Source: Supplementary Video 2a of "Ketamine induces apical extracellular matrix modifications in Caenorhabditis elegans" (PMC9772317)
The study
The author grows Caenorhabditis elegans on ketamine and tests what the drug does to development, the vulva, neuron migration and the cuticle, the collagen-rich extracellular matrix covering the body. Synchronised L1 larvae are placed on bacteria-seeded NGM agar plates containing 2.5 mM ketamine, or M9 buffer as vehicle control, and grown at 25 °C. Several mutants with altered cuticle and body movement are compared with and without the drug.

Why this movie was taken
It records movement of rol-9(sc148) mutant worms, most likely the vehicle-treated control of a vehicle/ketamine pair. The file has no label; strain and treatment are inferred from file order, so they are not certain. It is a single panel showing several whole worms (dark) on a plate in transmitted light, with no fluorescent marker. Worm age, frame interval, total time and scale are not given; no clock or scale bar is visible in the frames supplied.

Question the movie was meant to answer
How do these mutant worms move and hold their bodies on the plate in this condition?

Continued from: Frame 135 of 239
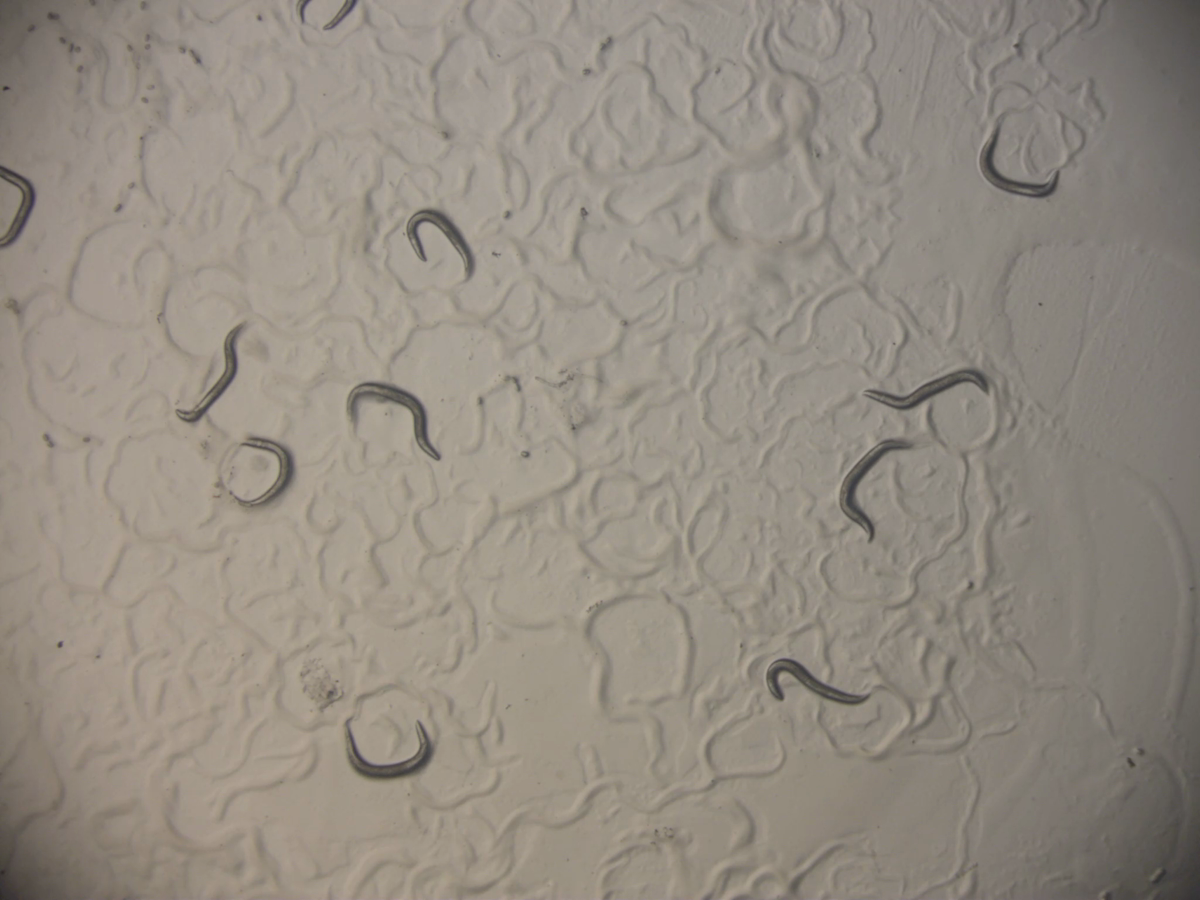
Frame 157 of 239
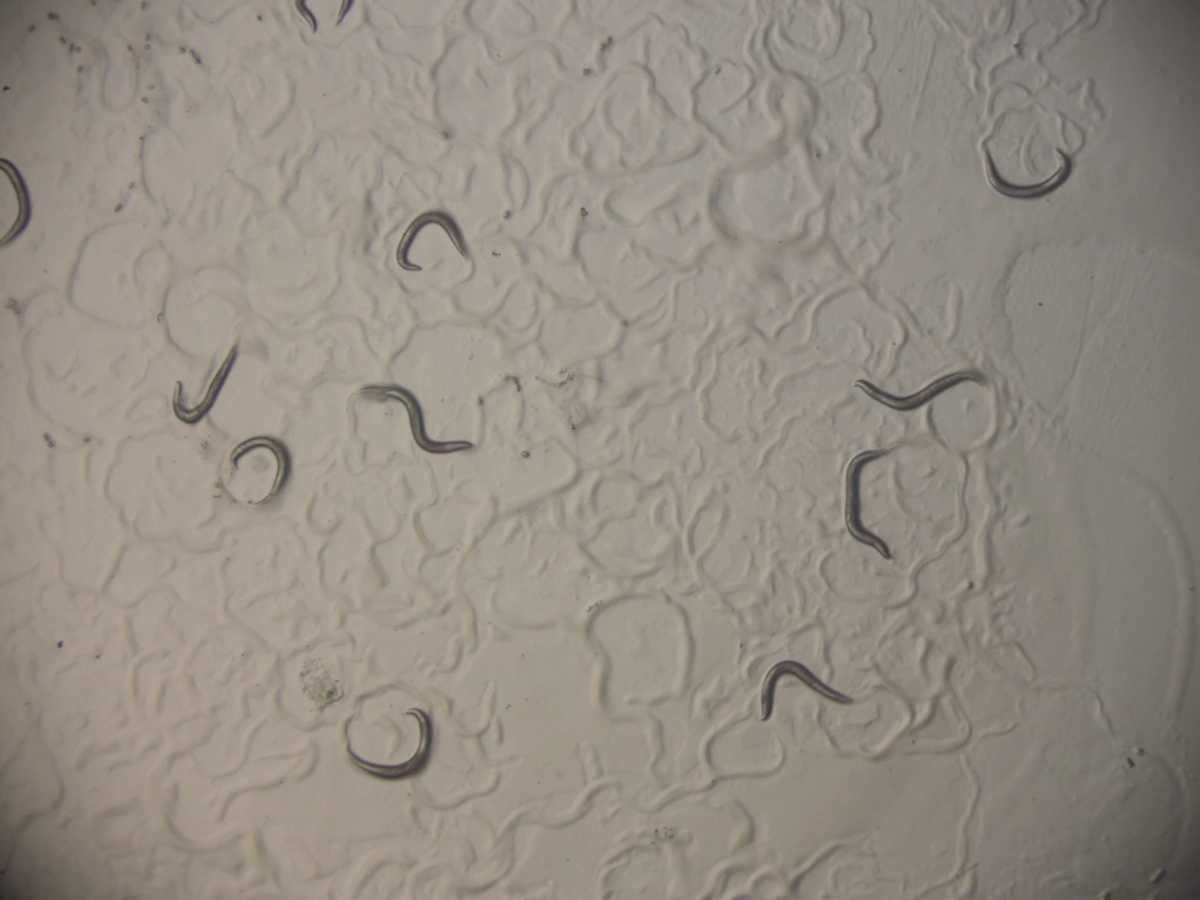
The worms' front ends set the turns and their bodies follow, supporting the idea that tip bending steers propulsion. The hooked worm, which had mostly flexed in place, now travels: its right-hand tip bends outward and extends while the other end is drawn out of its groove and over the arch. Its new front bend is counterclockwise, so the animal that opposed the majority now also turns their way. Its right-hand end is therefore leading here, though whether that is the head is unproven.

The small-ring, lower-left, ring-bound, upper-right and lower right-edge worms advance counterclockwise. The lower-right worm opens its hook but keeps that turn as its rear follows.

Two worms resist the bias. The one above the small ring tightens its outward hook clockwise, and the upper right-edge worm keeps its clockwise front bend while moving through a nearly fixed trough. A twisted cuticle thus probably biases turning without dictating every bend. Axial rotation remains unresolved.

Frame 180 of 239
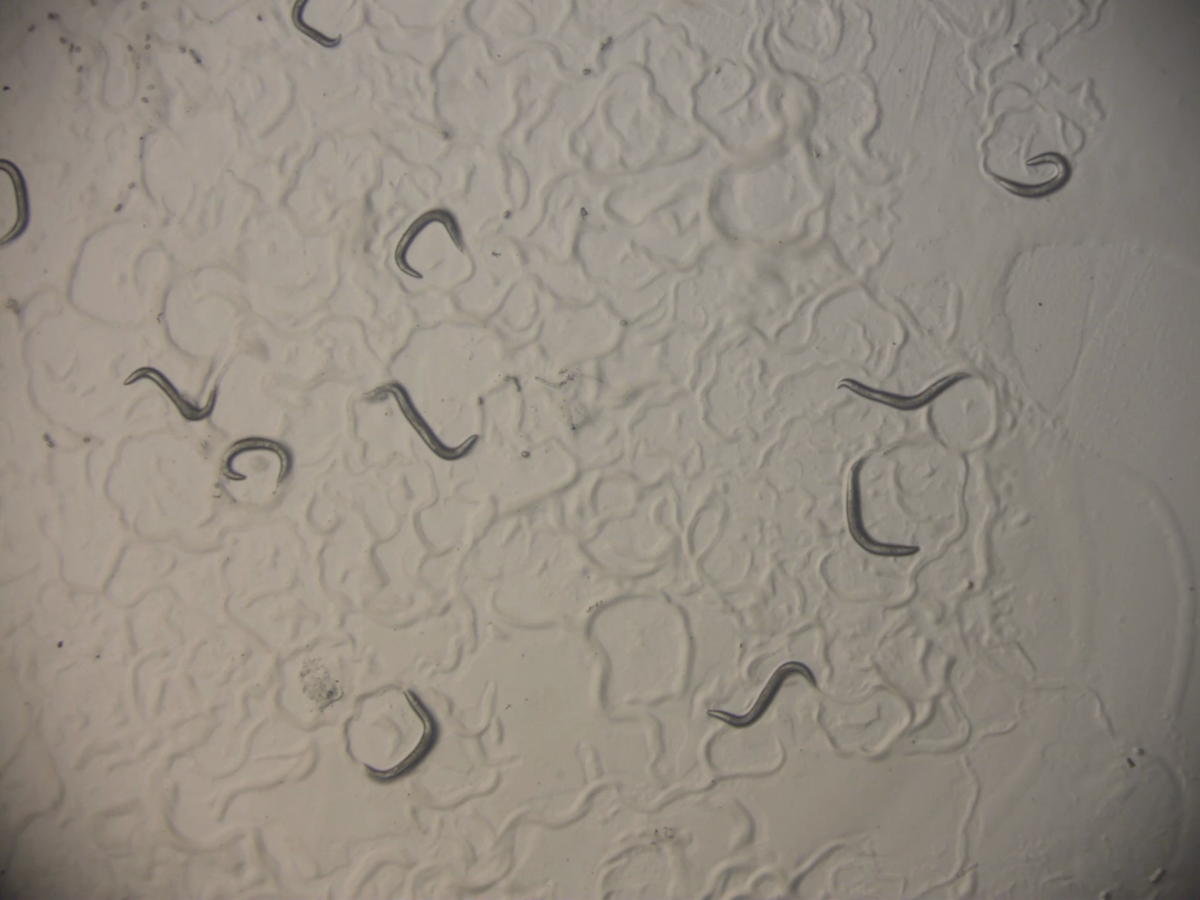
These worms can still generate alternating waves. The lower-right worm draws its rear over a nearly fixed counterclockwise arch while its extending front bends clockwise into an S. The worm above the small ring does the reverse: its clockwise hook stays as a fixed trough as the body passes through, and its front then bends counterclockwise. These alternations weaken my earlier reading of the lower-right worm's return to counterclockwise, which may simply have been one phase of normal undulation. The chiral bias probably lies in which bends dominate and persist over many cycles.

That bias is still visible. The upper-right worm curls its leading tip deep inside its ring, the small-ring worm tightens similarly, and the hooked worm's front swings counterclockwise as its rear leaves its groove. The lower-left and lower right-edge worms also advance that way. The upper right-edge worm keeps its clockwise trough while creeping forward.

Rolling by a twisted cuticle could convert alternating muscle activity into sustained one-sided arcs, but axial rotation remains unresolved.

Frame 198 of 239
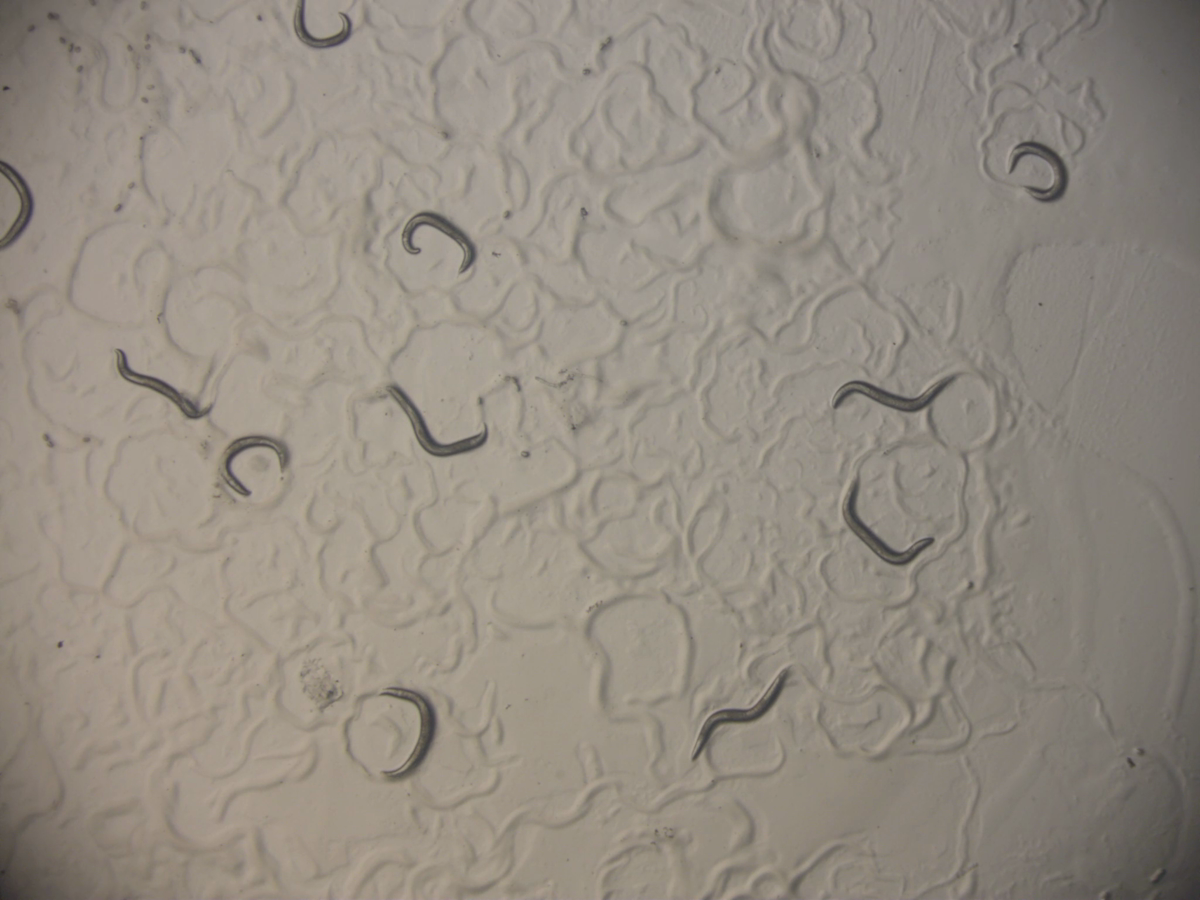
The worms alternate their bends while nearly all of them still turn counterclockwise. The upper right-edge worm, long holding a clockwise front bend, now bends its leading tip counterclockwise while its rear is drawn toward the nearly fixed trough. The lower-right worm also flips its front from clockwise to counterclockwise. The worm above the small ring does the opposite, swinging its tip clockwise as its rear leaves its bend. Their wave generators therefore work in both directions, as the last note argued.

The upper-right worm makes the clearest circling advance, its rear sweeping around the ring. The lower-left, lower right-edge and hooked worms also follow counterclockwise fronts, and the top-edge worm curls its tip that way.

The ring-bound worm above the hooked animal instead backs clockwise early on, its rear extending along the groove, then curls its front tightly inward. This is probably a brief command-circuit reversal followed by resumed steering toward the usual side. Axial rotation remains unresolved.

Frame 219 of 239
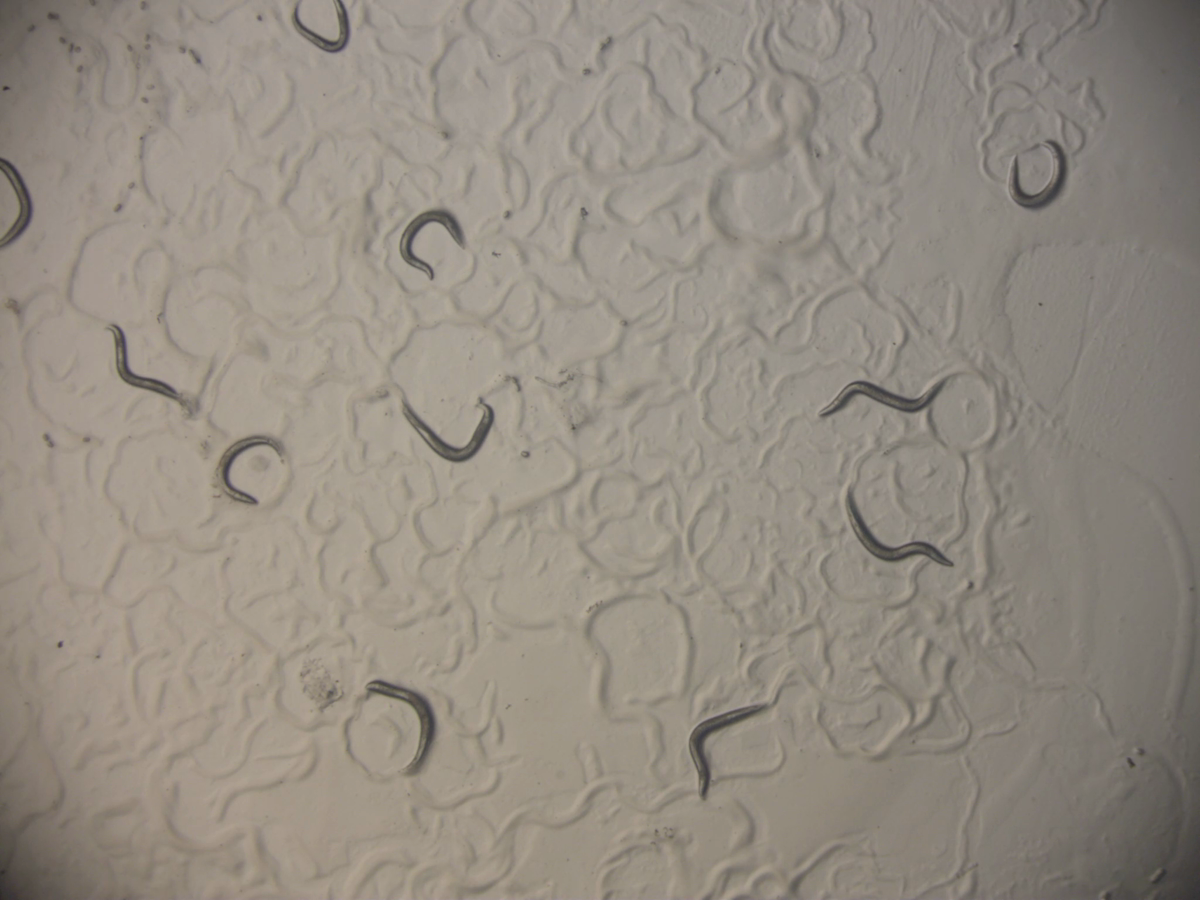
The worms' wave generators keep producing bends in both directions while most paths still curve one way. The lower right-edge worm, whose body has followed a counterclockwise curve, swings its leading tip across to a clockwise counter-bend as its rear is drawn forward. The lower-left worm likewise keeps its arc, but its front straightens out of the ring. The shared bias is therefore probably an offset on working undulation rather than a fixed bend.

Counterclockwise turning still dominates. The hooked worm's front rises as its rear is drawn toward the bend, the ring-bound worm above it uncurls its front and resumes sliding around its arch, and the lower-right worm pulls its straightening rear through a counterclockwise bend. The worm above the small ring travels clear of its old groove, its tip turning that way too.

The upper-right worm reverses. It first opens its loop, then slides back clockwise by roughly 0.4 of its body length, its tail advancing along the outer groove until the loop is nearly closed. This is probably a switch of its command circuits to backward drive. Axial rotation remains unresolved.

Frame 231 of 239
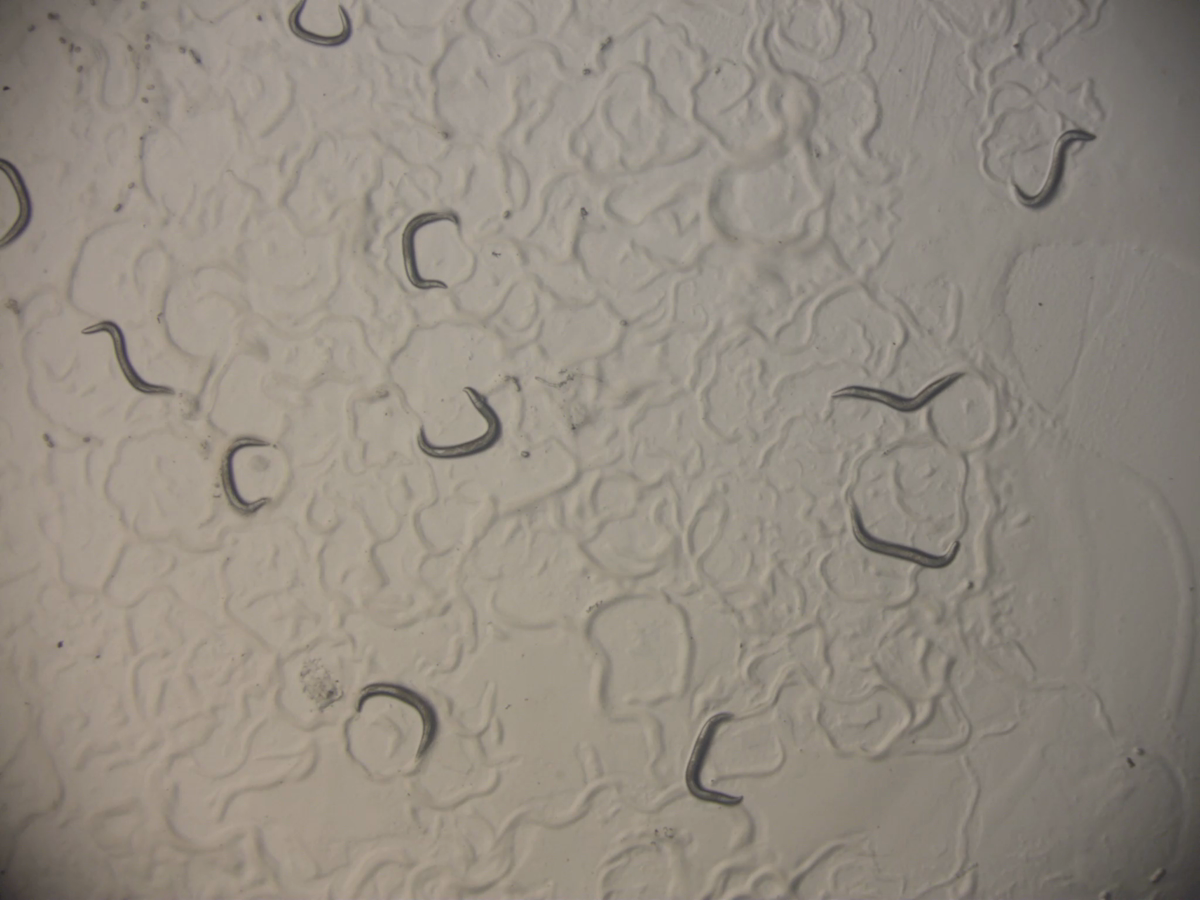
The worms now mostly renew their counterclockwise turns, which supports an offset on otherwise working undulation. The lower-right worm shows this most clearly: its leading end curls inward, the new bend deepens and its straight rear is drawn in, giving two counterclockwise bends with no clockwise bend between. Normal alternation would place an opposite bend there. A roll of the twisted body could keep successive dorsal and ventral bends on one side of the path, but axial rotation remains unresolved.

The lower-left and lower right-edge worms also curl their fronts back inward, so their openings last time were probably transient head swings rather than exits. The hooked, ring-bound and small-ring worms slide counterclockwise, and the worm above the small ring bends its advancing front that way.

The upper-right worm instead unfolds quickly from its loop into an S, its front bending clockwise. Coming after the apparent reversal, this is probably a reorientation. The upper right-edge worm appears to back along its groove.

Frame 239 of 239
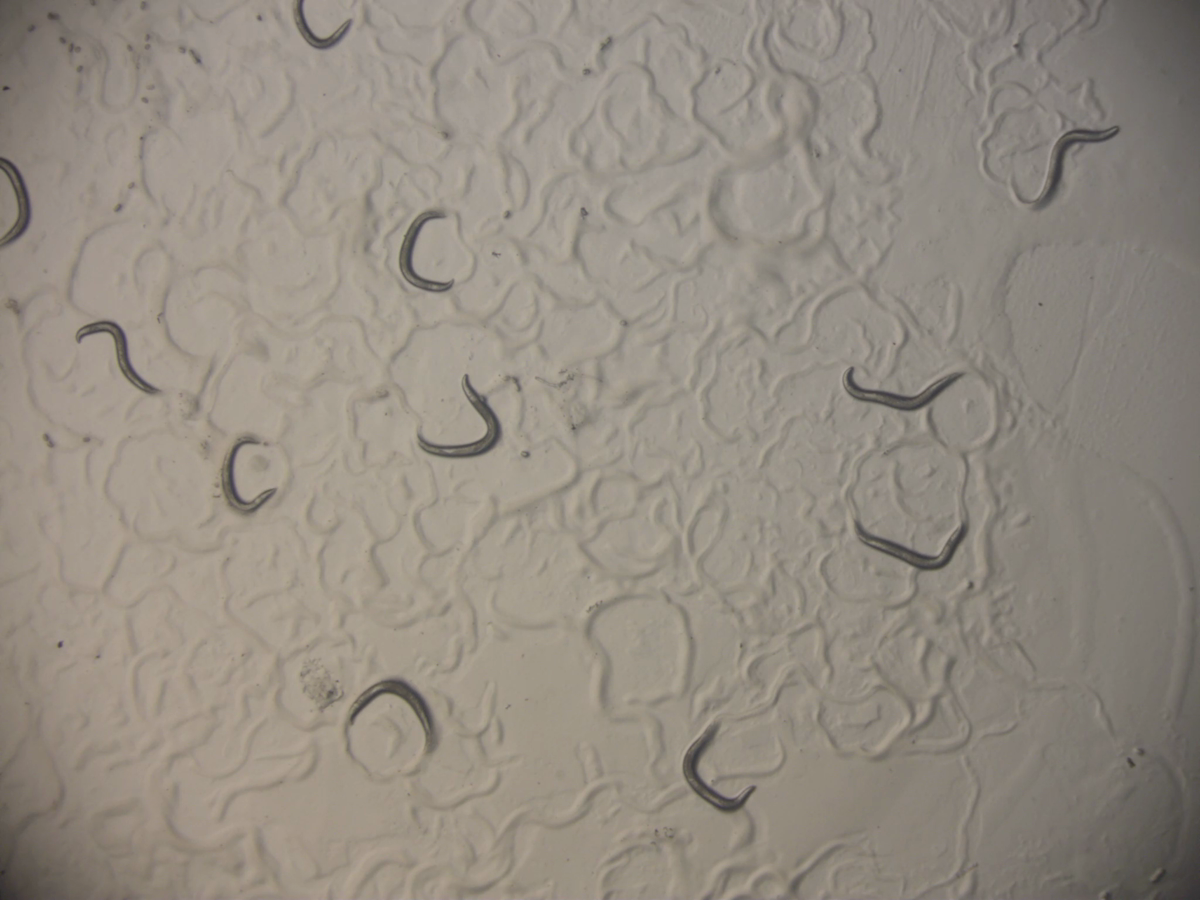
The worms end the movie as they mostly behaved throughout: their bodies follow counterclockwise turns led by the front. The lower-left, small-ring, ring-bound and lower right-edge worms all extend their fronts along their arcs while their rears are drawn in. The lower-right worm curls its leading tip further inward, turning its angular bend into a rounded C and continuing the succession of same-sided bends. The worm above the small ring hooks its advancing front the same way.

Two worms still show flexible bending. The upper-right worm leaves its loop, drawing its rear out of the groove as its body passes through the S; its tip then starts to turn counterclockwise. That supports a brief reorientation. The upper right-edge worm curls its front clockwise with little net travel.

Motor drive and wave propagation therefore work, and a twisted cuticle probably adds the shared turning bias. Axial rotation was never resolved, so rolling itself remains an inference.

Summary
These worms are muscular, pressurised tubes. Motor neurons bend the body, and the cuticle transmits force to the lawn and helps restore shape. In rollers, from other work, a helically twisted cuticle and body convert crawling into rotation and circling. rol-9(sc148) is a right-hand roller with a gain-of-function change in MLT-11, a predicted protease inhibitor, not a collagen (PMC8733821).

At frame 1 most worms held a C or hook, and ring tracks already marked the lawn. By frames 19–52, bodies were sliding through nearly fixed bends, showing working propulsion, and most turned counterclockwise as viewed. The lower-left and small-ring worms completed a lap near frames 215–220 and had turned about 415–420 degrees by frame 239. The lower right-edge worm traced about 320 degrees of a larger ring. In the lower-left and small-ring worms, counterclockwise bends kept forming at the front and passing rearward with almost no clockwise bend along mid-body.

Circling was interrupted. The lower-right worm left its ring (about 88–135), alternated its bends (180–198), then made successive same-sided bends by frame 231. The worm above the small ring alternated its bends for most of the movie, with little net turning bias. The hooked worm at first lay bent the other way, then turned counterclockwise from about frame 135. The ring-bound worm backed up briefly around frames 18–30 and 180–198. The upper-right worm reversed by roughly 0.4 body length before frame 220, then unfolded into an S. The left-edge worm mostly kept its C and moved little.

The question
The movie answers the question partly. These worms mostly hold C- or hook-shaped bodies and crawl in tight arcs with a shared turning direction: six of nine worms that could be followed kept a net counterclockwise bend in at least 95% of frames. They are not paralysed or locked: S-shapes, counter-bends and exits occur (52, 135, 180–198, 239), with probable reversals around frames 18–39, 39–65, 180–198, 203–220 and 219–231. A turning bias on working undulation describes this best.

Rolling about the long axis, the defining roller trait, is never visible, so a twisted cuticle remains an inference, and the viewed turning sense cannot be tied to right-hand rolling without knowing the optics. The movie cannot give speed without scale or timing. Alone it shows no ketamine effect. In the companion file that is probably its ketamine-treated pair, most worms undulate with alternating bends along winding tracks, with few rings: the median share of bending left after opposite bends cancel is 0.43, against 0.98 here. The rol-6 pair differs the same way. This fits the vehicle label and suggests that ketamine weakens circling, but each condition is one clip, and treatment and strain are themselves inferred.

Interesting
1. Two rings of different size take similar lap times. The small-ring and lower-left worms turn about 419 and 416 degrees over the movie, although their ring radii differ by about a quarter (31 against 41 pixels). Turning rate might be set per undulation cycle or roll rather than by path length. Confidence is low, with two animals; the lower right-edge worm, on a still larger ring, turned only about 320 degrees. Tracking many worms at a known frame rate, with a one-sided body marker, would test this.

2. Successive same-sided bends are the rule on the rings. The lower-left worm makes one about every 23 frames and the small-ring worm about every 16–19, and the lower-right worm shows them too, although it also alternates. A roll between bends could explain this, as could biased head bending; confidence is high for the pattern, low for its cause. Calcium imaging of dorsal and ventral muscles with vulval orientation would separate them.

3. Some worms stay on rings while others leave. Grooves may guide worms back along their own paths, adding to the bias. Confidence is low, because the tracks may simply record circling. Moving worms to fresh or firmer agar and comparing path curvature would test it.

